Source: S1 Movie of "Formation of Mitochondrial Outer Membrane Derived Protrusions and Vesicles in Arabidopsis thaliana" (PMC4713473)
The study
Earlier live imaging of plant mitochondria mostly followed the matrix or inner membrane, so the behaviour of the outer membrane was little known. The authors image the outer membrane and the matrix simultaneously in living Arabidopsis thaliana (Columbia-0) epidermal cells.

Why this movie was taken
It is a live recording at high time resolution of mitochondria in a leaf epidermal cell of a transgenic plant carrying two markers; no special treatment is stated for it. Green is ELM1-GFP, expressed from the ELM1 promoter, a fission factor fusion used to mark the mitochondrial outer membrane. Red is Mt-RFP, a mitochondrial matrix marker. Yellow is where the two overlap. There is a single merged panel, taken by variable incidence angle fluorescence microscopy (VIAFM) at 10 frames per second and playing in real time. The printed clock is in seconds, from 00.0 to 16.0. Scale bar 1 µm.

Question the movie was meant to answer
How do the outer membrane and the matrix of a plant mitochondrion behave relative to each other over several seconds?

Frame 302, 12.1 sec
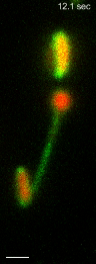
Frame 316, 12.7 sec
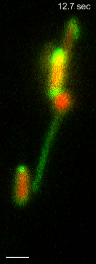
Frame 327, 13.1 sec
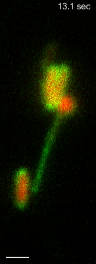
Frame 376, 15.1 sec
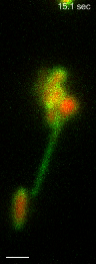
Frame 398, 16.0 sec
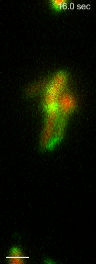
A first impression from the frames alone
Tubule breaks within the matrix-free part and releases an ELM1-GFP fragment without matrix. Frames: the shaft is intact until about 15.3 s. At 15.4 s a gap separates a stump from a faint ELM1-GFP fragment, which leaves at several µm/s while the stump shortens and bends. The fragment looks dimmer than the outer shaft did just before, so much of the ELM1-GFP may have stayed with the stump, or motion or depth dims it. Inference: this sheds pure outer membrane and spares the matrix. Tearing, DRP3 scission and thinning to rupture all remain possible.

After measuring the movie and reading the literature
Outer-membrane tubule breaks, releasing a matrix-poor piece
In the one break filmed (1 event, 1 cell, 1 movie), a thin tube of mitochondrial outer membrane parts within about a tenth of a second and a piece with little or no matrix label is carried away, which is the event the authors took this movie to show and already report as vesicle formation.

What could not be tested comes first: this is one break, in one tubule, one cell and one movie, with no second movie, inner-membrane marker or dynamin marker. Nothing below extends beyond that event.

Plant mitochondria can push out thin tubes of outer membrane with little or no matrix. Does this tube really break and shed a piece? It does, as far as the pixels can show. The file holds 146 distinct camera frames among 399, so the episode rests on seven. At frame 382 the tip is at y=197; in the next camera frame, 384, the stump ends at y=169 and a separate green piece lies on the same axis over the former tip. Green in the gap falls from 336 to 62, 21 and 12, reaching control level at 390; the trace at 384, and a slight one at 387, could be a short-lived thread, blur or glow. The piece moves off at about 5-8 µm/s. A passing particle is the main rival. I found no separate particle approaching beforehand and no interior free blob in 140 earlier camera frames, but the detector caught the fragment itself in only one of five frames, so its silence is weak evidence.

Several measurements limit the interpretation. The fragment's red/green ratio is about a tenth of a mitochondrion's, yet slightly above the shaft's: 0.101-0.108 against at most 0.091 in 26 patches. Substantial matrix is excluded; a trace is not. 'Pure outer membrane' is an inference, since Mt-RFP does not show inner membrane. After halo correction the fragment holds 53-88% of the green beyond the middle of the gap. Some ELM1-GFP may have stayed with the stump, the cut may have been nearer the tip, or motion and depth may dim it. Total green drops too much in the overlapping mitochondria to decide. Thinning before rupture is not established.

The mechanism is untested. A mitochondrion beside the tip departs just before the break, which makes pulling plausible, but one coincidence does not show cause.

The source paper reports this event as its central finding: the protrusion 'was pinched off at the tip' at 15-16 s, with stump and fragment marked in Fig 1C. MDVs are as frequent without DRP3A and DRP3B, which partly answers the proposed check. Liu et al. 2024 show force-driven breakage of matrix-free tubules in mammalian cells, dependent on DRP1. What remains new is descriptive detail of one published event, so interest is low.

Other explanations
1. Unrelated passing particle plus simple retraction: about 4%. Tests: on-axis start at the tip; no separate precursor; interior free green blobs in 0 of 140 raw frames before the break. Weakness: the detector caught the fragment itself in only 1 of the 5 frames 384-395, missing it beside the mitochondrion or outside its window; edge particles do occur and a faint second spot is present.
2. Thread too thin to see: about 4%. For: gap 62 at 384, 21 at 387. Against: 12 at 390, within controls. Faster, more sensitive imaging needed.
3. Coding or mid-exposure ghost: under 1%. The fragment moves over several distinct frames and appears in the authors' separate GFP panel.
4. A little matrix in the fragment: not excluded at trace level (red/green excess); substantial matrix is excluded by the ratio and Fig 1C.
5. Cutting mechanisms (tearing, thinning to rupture, DRP3, another dynamin): none tested here. Equal MDV numbers in drp3a drp3b (Fig 3B) show DRP3 is not required for MDVs to exist, not that it was absent here.

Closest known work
PMC4713473 (source, opened): same event, frames and conclusion. Left as new: only measurements of this 1 event.
PMC10998583 (Liu et al., PNAS 2024, passages opened): tension pulls matrix-free outer-membrane tubule segments and later fission makes matrix-excluded MDVs. Same: protrude, decouple, break. Differs: mammalian cells, force applied, DRP1/MFF dependence tested.
PMC4973790 (outer-membrane bridges, follow-up): not in the open collection, unread.
PMC4585081: abstract opening only.

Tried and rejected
Thinning before rupture: distal/proximal ratio 0.68 at frame 382, but quiet frames reach 0.65 and a mitochondrion contaminates earlier values; unproven.
Claim that the fragment's red/green equals the shaft's: withdrawn, it is slightly higher.
Claim that GFP retention by the stump is unsupported: softened to cannot tell, after halo correction gave 53-88% of expected.
Whole-structure green: falls from about 304,000 (382) to 275,000 (387) and 261,000 (390), far more than the fragment carries, mostly in the overlapping mitochondria above; conservation cannot be tested.
Threshold tracking merged with the mitochondrion; mirror-halo control cut by image edge, replaced by a template, which at 395 was itself cut off and is not used. Tip routine failed before raw frame 138.

